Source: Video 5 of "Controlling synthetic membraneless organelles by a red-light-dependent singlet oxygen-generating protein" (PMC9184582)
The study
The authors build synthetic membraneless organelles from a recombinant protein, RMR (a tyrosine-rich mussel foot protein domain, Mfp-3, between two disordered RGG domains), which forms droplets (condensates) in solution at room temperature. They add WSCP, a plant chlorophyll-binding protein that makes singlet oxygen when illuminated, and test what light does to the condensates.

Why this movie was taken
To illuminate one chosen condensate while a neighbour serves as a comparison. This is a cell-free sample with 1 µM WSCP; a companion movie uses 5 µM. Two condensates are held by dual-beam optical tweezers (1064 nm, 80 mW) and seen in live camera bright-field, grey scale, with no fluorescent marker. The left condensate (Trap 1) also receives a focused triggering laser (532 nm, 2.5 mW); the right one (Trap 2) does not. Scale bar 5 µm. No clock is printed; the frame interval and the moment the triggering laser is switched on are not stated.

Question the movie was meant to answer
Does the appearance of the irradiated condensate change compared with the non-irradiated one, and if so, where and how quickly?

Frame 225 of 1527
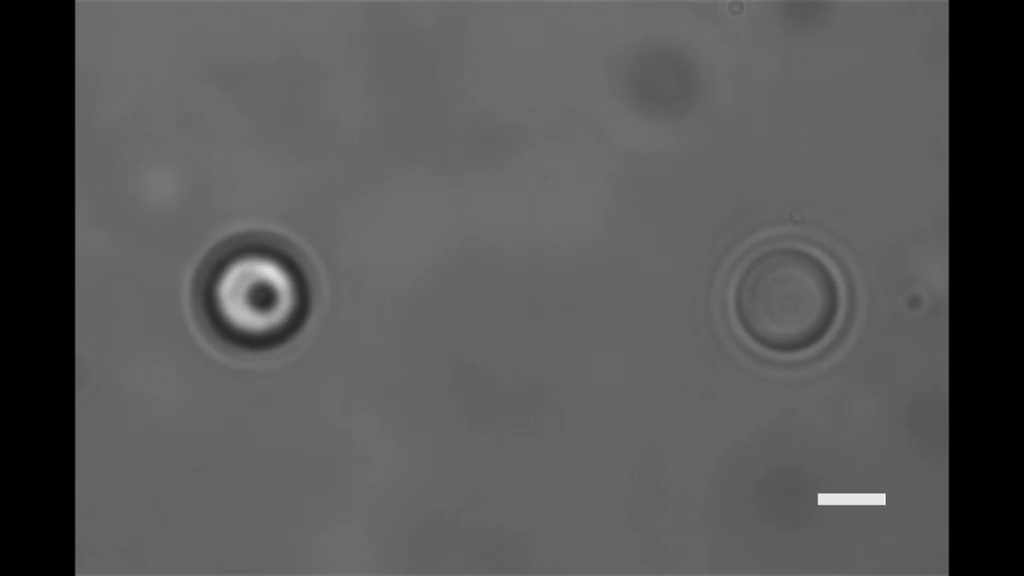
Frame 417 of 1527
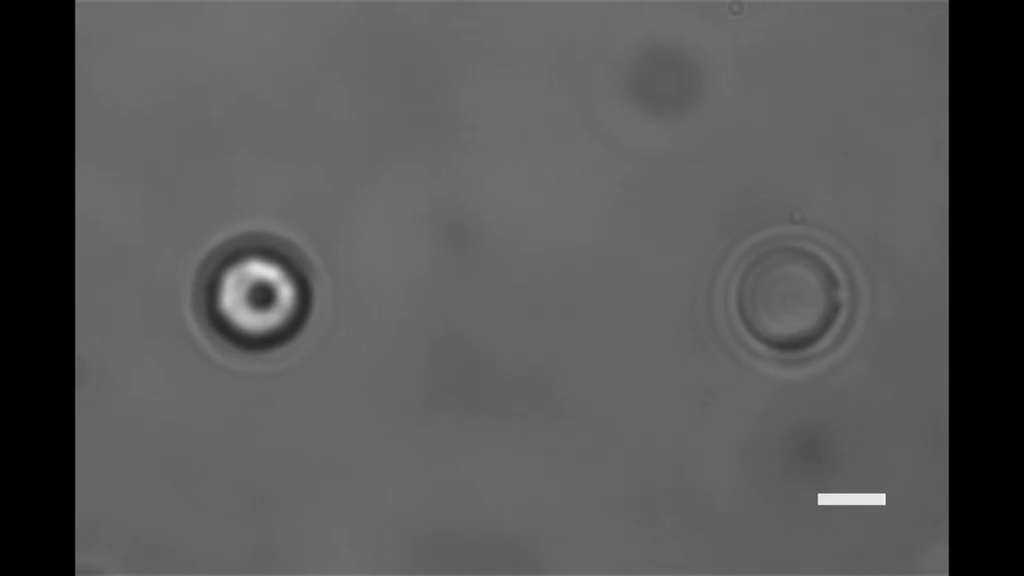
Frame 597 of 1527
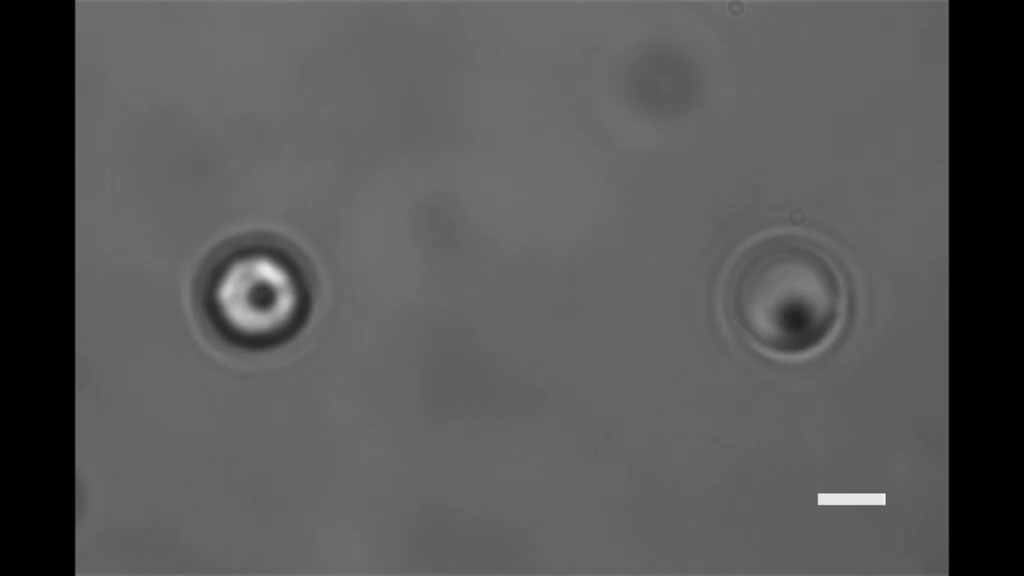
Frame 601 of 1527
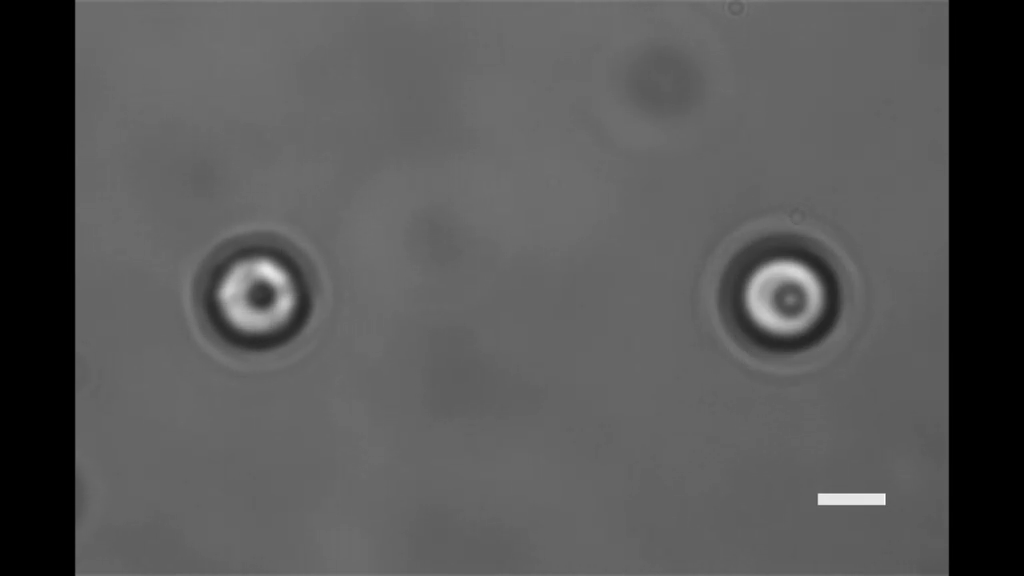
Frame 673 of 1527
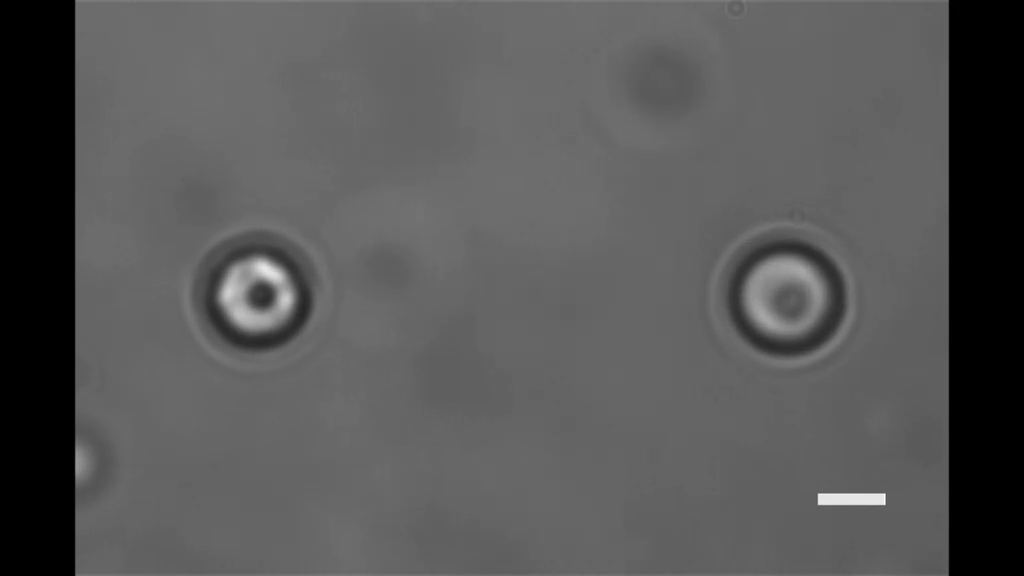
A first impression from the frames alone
An initially smooth annulus becomes angular and sectored with no visible arrival, then stops changing. Seen: the annulus is nearly smooth at frames 131-175, has an upper streak by 218-225, is angular and multi-sectored by 349-436, and hardly changes from about 436 to 697. No body visibly joins between about frames 91 and 727, and the outer outline stays round. Trap 2's interior stays smooth over the comparable pre-capture period. Inference: the RMR protein or its surface became uneven and then stopped changing. Self-limiting chemistry (used-up tyrosines, WSCP bleaching, local oxygen depletion) or a stiff skin buckling into facets would both give an onset and a plateau. Slow settling of the two captured bodies could do the same, and the laser onset is unknown.

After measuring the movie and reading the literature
Lit droplet slowly roughens without pausing
In one movie, the single droplet given an extra green laser becomes lumpy gradually and does not pause as the first reader thought; this fits the slow light-driven hardening the authors already report, but the movie alone does not prove light is the cause.

The tests that would settle the cause cannot be run here: there is no laser log, no height reset and no movie without WSCP. What follows is one irradiated droplet.

Seen. The lit condensate loses its smooth ring, but the 'starts, then stops' story is wrong. Fine angular unevenness of the annulus rises from 1.0% of its brightness at frames 41-80 to 7.9% at 641-680. The slope is 2.1 units per 100 frames over 120-436 and 1.6 over 436-697, with an interval well above zero: modest slowing, no plateau. What settles is the layout; consecutive blocks correlate at 0.98 or more from frame 421 while amplitude nearly doubles. The eye probably took a fixed layout for a halted process.

Against a light-specific reading. Non-irradiated Trap 2 also roughened after its own capture, from 1.0% to 1.8% in about 45 frames, at a rate like Trap 1's, before smoothing to below 1%. It was height-matched for only about 70 frames. Trap 1 therefore exceeds its control only after about frame 160. Orientation also matters: in Movie 4 a reorientation alone dropped the measure from about 10 to 7.3.

For it. Rim and outer-ring radii in Trap 1 hold steady, though annulus brightness drifts down 3-4%. No visible body joins between 91 and 742. Sectoring occurs in 3 of 3 irradiated condensates in the movies I opened and by eye in 0 of 2 non-irradiated partners, although Movie 4's partner roughens late for an unknown reason. Stills without WSCP stay smooth in the same view (n = 2). Two of two early captures merge into a round outline within frames; two of two late ones leave lasting sectors, although the second early capture left a slowly fading off-centre component.

Inferred. Gradual light-driven stiffening is the best reading, at about 75%. Settling of captured material is weakened, not excluded, since lopsidedness falls while fine structure grows. Self-limiting chemistry loses its evidence in this window, yet Movie 4 is nearly flat after frame 110 and Movie 5 flattens later, so it remains untested there. Skin against bulk cannot be told from defocused bright-field.

Known. The paper says 1 µM WSCP gives a decelerated transition, and Supplementary Fig. 12 shows this sample smooth at 8 s, sectored at 32 s and disrupted at 50 s. Laser gelation of single condensates is also known (PMC11258780). Only one droplet's time curve is left as new. Low score.

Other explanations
Main causes, about 100% with the 75% above:
1. Slow settling or mixing of the two captured bodies: about 13%. For: h1 jumps 6.5-8.5 to 17 at frame 91; Trap 2 also roughens after a capture. Against: h1 falls 15.3 to 7.0 while harmonics 3-12 grow about fivefold; Trap 2 smooths again. Not a matched pair; not excluded.
2. Height drift, tilt or reorientation: about 6%. For: small drift in annulus brightness and radius, and sectors rotate by tens of degrees. Against: rim and outer ring steady.
3. Laser heating or 1064 nm without WSCP chemistry: about 5%. Trap 2 also receives 1064 nm; 532 nm without WSCP is covered only by Fig. 5d stills, n = 2.
4. Compression: about 1%. Keyframe jumps each 128 frames do not step the trace.
Sub-readings within solidification, from the first reader:
a. Self-limiting chemistry: its evidence, a plateau at 436-697, is absent; slowing by about a quarter, the later flattening (0.89 per 100 frames over 770-1080) and Movie 4's near-flat stage leave it possible elsewhere. Untested.
b. Stiff skin buckling into facets: for, polygonal edge and fixed layout; against, no sudden onset, no shrinkage by defocused radii. Untested, about 15%.

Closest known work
Nearest: PMC9184582 (source, opened): same transition, same sample in Supplementary Fig. 12, qualitative. What is left as new: only the time curve of one droplet.
PMC11258780 (opened by passages): laser pulses gelate individual spidroin condensates, tunable with absorbing dyes; nearest outside the source. Differs: protein, FRAP readout, no sector texture in the passages read.
PMC13183982 (opened by passages): UV crosslinking makes DNA/polylysine droplets solid-like with arrested fusion; differs in chemistry and illumination.
PMC8924231 (opened by passages): simulations; maturation of preformed droplets leaves them nearly spherical, asphericity comes mainly from fusion to arrested droplets.
PMC11288893 (opened by passages): FUS droplets form a solid shell over days to months; not light-driven.
PMC8514506 (opened by passages): fluid condensates at R = 3 µm fuse in 30-1774 ms; context only.

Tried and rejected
Plateau: not found. Frame-150 pattern memory: free rotation to 45 degrees gives correlations near 0.9, but random-phase patterns reach 0.87 (95th) and 0.92 (99th percentile), so sustained significance starts only at 427; chained alignment gives 0.5-0.8 before that. Not claimed.
Trap 2 edge radius before 601 is unusable (flips between 0.5 and 2.5 px). First Movie 4 crop was misplaced, repeated in a check. Start at the laser site: first streak is upper/upper right like the printed marker, but the core was already off-centre and the pattern rotates; not claimed. Movie 4 changes by about frame 12 whereas Fig. 5c shows change at 7-8 s, so the movie's zero is unknown and speeds in seconds are not compared. My first version said Trap 2 merely stays low; its similar short-term rise is now stated, and the probabilities are lowered.

